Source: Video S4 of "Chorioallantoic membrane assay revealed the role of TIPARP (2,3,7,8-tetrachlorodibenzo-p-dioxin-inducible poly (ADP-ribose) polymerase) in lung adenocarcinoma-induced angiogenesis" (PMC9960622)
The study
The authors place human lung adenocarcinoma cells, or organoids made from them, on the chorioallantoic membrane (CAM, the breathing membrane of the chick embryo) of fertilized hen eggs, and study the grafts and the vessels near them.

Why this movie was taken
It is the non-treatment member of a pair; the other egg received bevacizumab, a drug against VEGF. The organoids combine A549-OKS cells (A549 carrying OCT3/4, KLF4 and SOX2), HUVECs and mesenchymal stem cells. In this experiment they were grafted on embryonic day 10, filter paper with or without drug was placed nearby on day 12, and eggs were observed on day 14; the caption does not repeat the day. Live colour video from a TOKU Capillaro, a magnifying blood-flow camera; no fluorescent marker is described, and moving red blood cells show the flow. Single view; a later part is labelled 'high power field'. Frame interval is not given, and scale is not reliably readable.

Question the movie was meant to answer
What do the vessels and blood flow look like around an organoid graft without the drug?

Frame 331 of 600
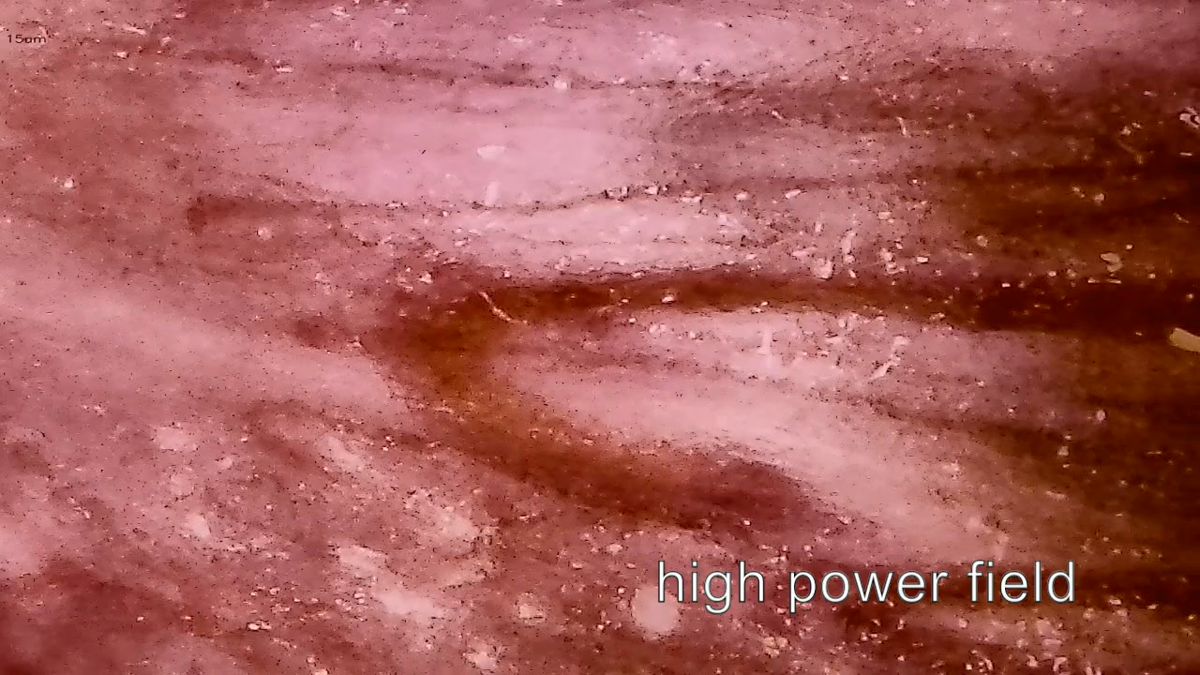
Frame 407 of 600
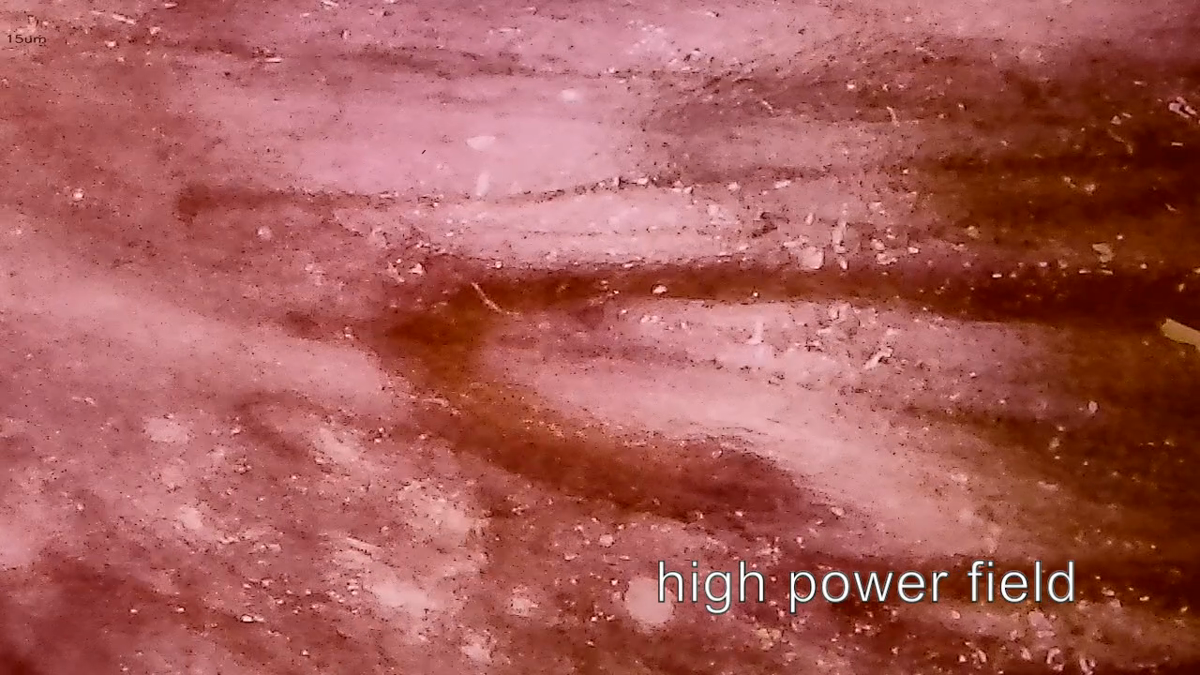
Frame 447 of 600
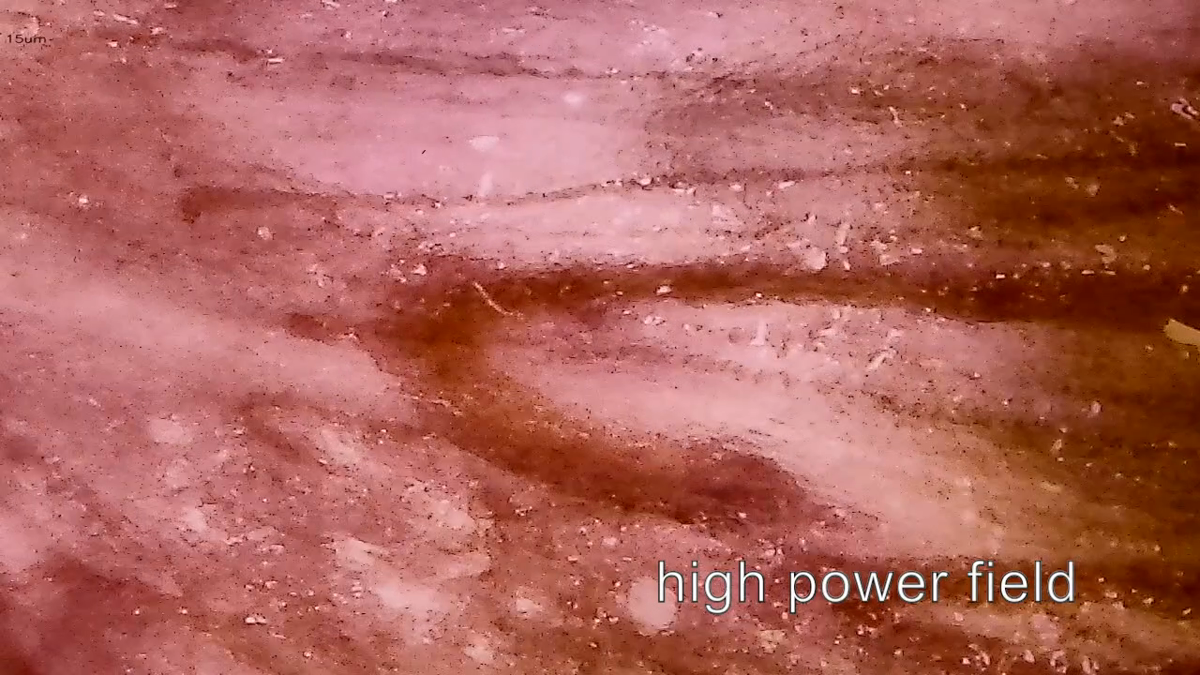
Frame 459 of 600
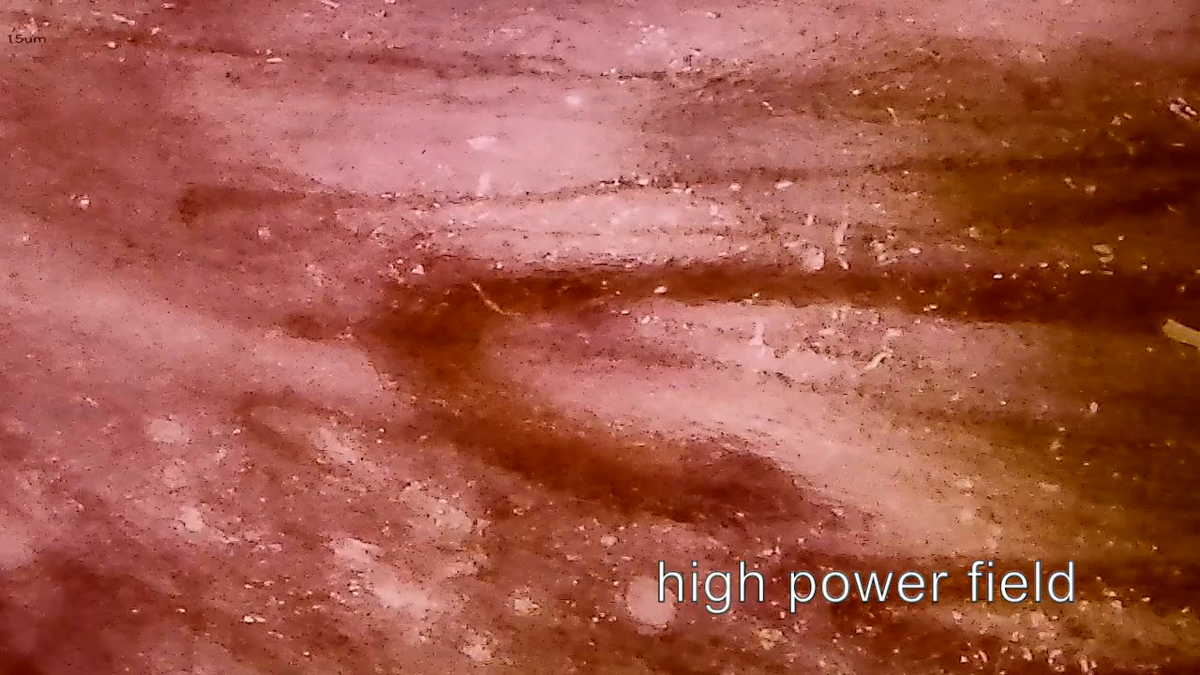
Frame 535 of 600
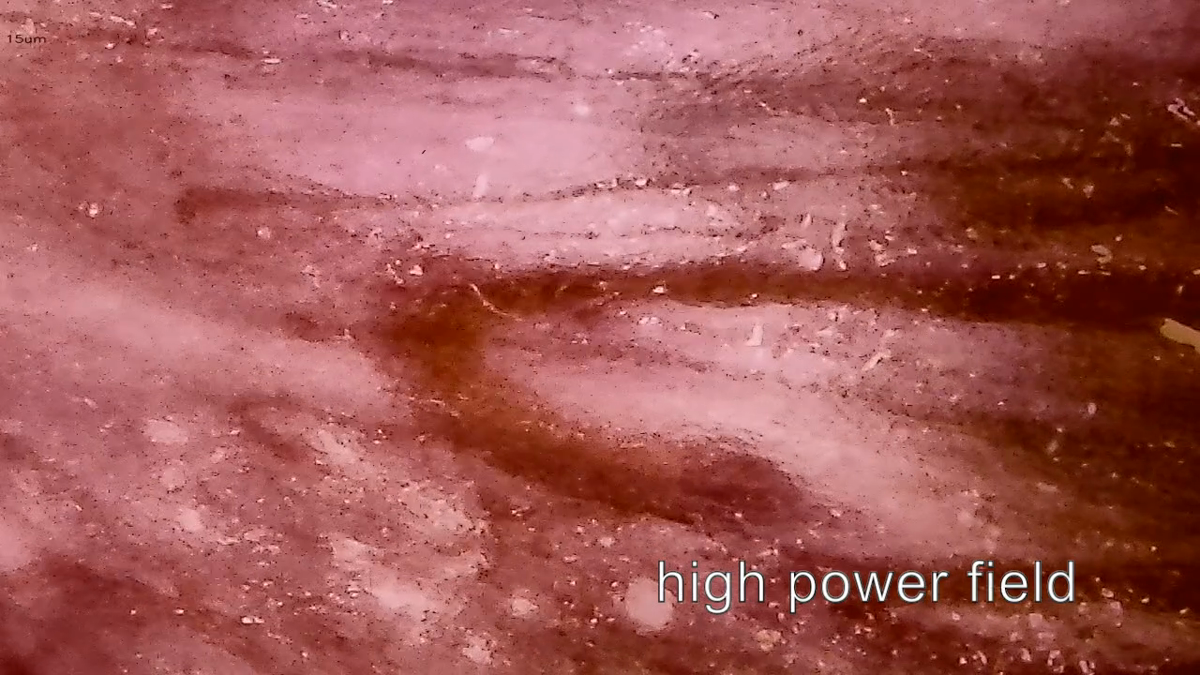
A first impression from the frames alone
Possible small circuit at the bend: clumped red cells arrive between the limbs while a weaker stream leaves round the outside. Seen in the consecutive frames followed in the notes: dark clumps travel toward the bend throughout the high-power view, slow near it, and a fainter stream runs round the outer margin toward the fading limb. The contact sheets alone are too sparse to track individual clumps. Established knowledge: red cells and plasma divide unequally in small vessels, and apparent speed falls where a vessel widens, branches or dips. Inference: a local loop or shunt may return blood beside the graft without entering it, so a vessel that points at a graft need not perfuse it. The link between the two streams is not visible.

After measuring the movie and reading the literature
Slow outer stream is probably the hairpin's edge
Beside one lung cancer graft on a chick egg membrane, a thin vessel does carry blood cells toward the bend of a larger hairpin vessel, but the slow stream around the outside of that bend is best read as the slow edge of the larger vessel's own flow, and no shunt between the two is shown.

What could not be tested comes first. Nothing in this file separates depths, no plasma tracer was used, flow in the straight upper limb could not be resolved, and the clump-linkage test had no power. All claims concern one bend in one egg, seen in 2 of 2 clips.

The first reader saw clumped red cells arriving between the limbs of a hairpin vessel beside an untreated organoid graft, and a fainter stream leaving round the outside, and suggested a small circuit that spares the graft.

Both streams are there. After stabilisation and removal of duplicate frames, clumps between the limbs move toward the bend in 3 of 3 segments at 10-17 pixels per unique frame, doubling at lag 2, while two control strips show no directed motion above the null. The outer margin carries cells round the bend into the lower limb; its speed of 5-8 pixels is approximate because lag 2 does not double. The low-power clip agrees. One detail is corrected: the fine stream slows 150-300 pixels before the bend, where its moving band widens, then speeds up.

The circuit is not supported. Flow at the bend forms one turning field. Speed rises inward from the edge, clearly in the lower limb, where lag 1 and lag 2 agree at three offsets, and less clearly at the bend, where 7 of 12 offsets beat the null and lag 2 does not double. The outer stream is therefore most likely the slow edge of the hairpin's own flow, about 70%; a separate small vessel at another depth remains possible. Whether the fine vessel joins the hairpin or crosses it is unseen.

Other movies add little: 0 of 3 opened show the circuit. In the bevacizumab egg both tested limbs run the same way, and in the ungrafted egg one fine branch flows into a fine vessel running toward a large one, so small tributaries occur without a tumour.

The paper says vessels in this movie flow around the graft and form capillary webs, and claims recirculation in another graft. Fig. 3, the figure for this experiment, shows no flow. Shunting through short tumour pathways is an established idea (PMC2682204).

One feature remains open: a spur on the graft side shows opposite motion along its two edges. A tiny loop, an eddy in a blind pocket or crossing vessels would fit; its tip is unseen and lag 2 does not confirm the speeds. Overall this is best read as ordinary flow in a bending vessel with a fine neighbour, of modest interest.

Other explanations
1. Local circuit between the limbs stream and the outer stream, bypassing the graft (the reader's reading): about 8%. For: both streams exist and both reach the bend. Against: flow at the bend forms one turning field, no clump correlation (no power), and nothing shows blood avoiding the graft. If the fine vessel simply joins the hairpin, its cells leave by the lower limb; that is an ordinary confluence and is not counted here.
2. Outer stream is a separate small vessel along the bend at another depth: about 18%. For: motion contrast is highest at the edge, the bend gradient has gaps and does not double at lag 2, and a second stream enters at about (370-460, 425-435). Against: lower-limb gradient seen at both lags.
3. Motion, compression or sharpening artefact: about 4%. For: the video is sharpened and half its frames are duplicates. Against: several directions at once above the null, none in control tissue, residual local shift about 0.2 px, same pattern at low power.
4. Slowing by widening or fanning of the fine vessel (a separate question): about 65%; the moving band widens where speed falls, but speed rises again at x about 570 and beyond while the band there is still wide or too faint to measure. Dipping in depth is not excluded.

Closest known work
PMC9960622 (source; opened): nearest. Same movie; reports flow around the graft, and for S3 recirculation through a capillary network; no measured flow and no account of this bend.
PMC2682204 (structural adaptation of normal and tumour microvascular networks; opened at 'shunt'): proposes functional shunting through short pathways with long ones underperfused. This is the general idea behind the reader's inference; it does not concern this CAM geometry.
PMC8669669 (coalescent angiogenesis in the CAM; opened, passages): standard-deviation maps of intravital video and preferential flow pathways; similar analysis, no graft.
PMC12893948 (CAM lung cancer review; opened at keywords): the only hit for my terms was the source paper in its references.
PMC2911408, PMC8730408 and PMC4735796: seen in search results only, not opened; leads for pillars, side pockets and branch flow.
What is left as new: only the measured flow directions at this one bend and the two-way spur.

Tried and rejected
Clump cross-correlation between streams: no link, no power. Pulsation: no usable common period; the 24-frame peaks sit at the filter edge and the image shifts share them. Upper-limb direction: unresolved. A first fine flow map returned nothing and was redone. The vessels labelled inter0 and V2 flow away from the bend, opposite to the fine vessel; their ends are not visible, so they are not claimed as a return path, but they leave that possibility open.

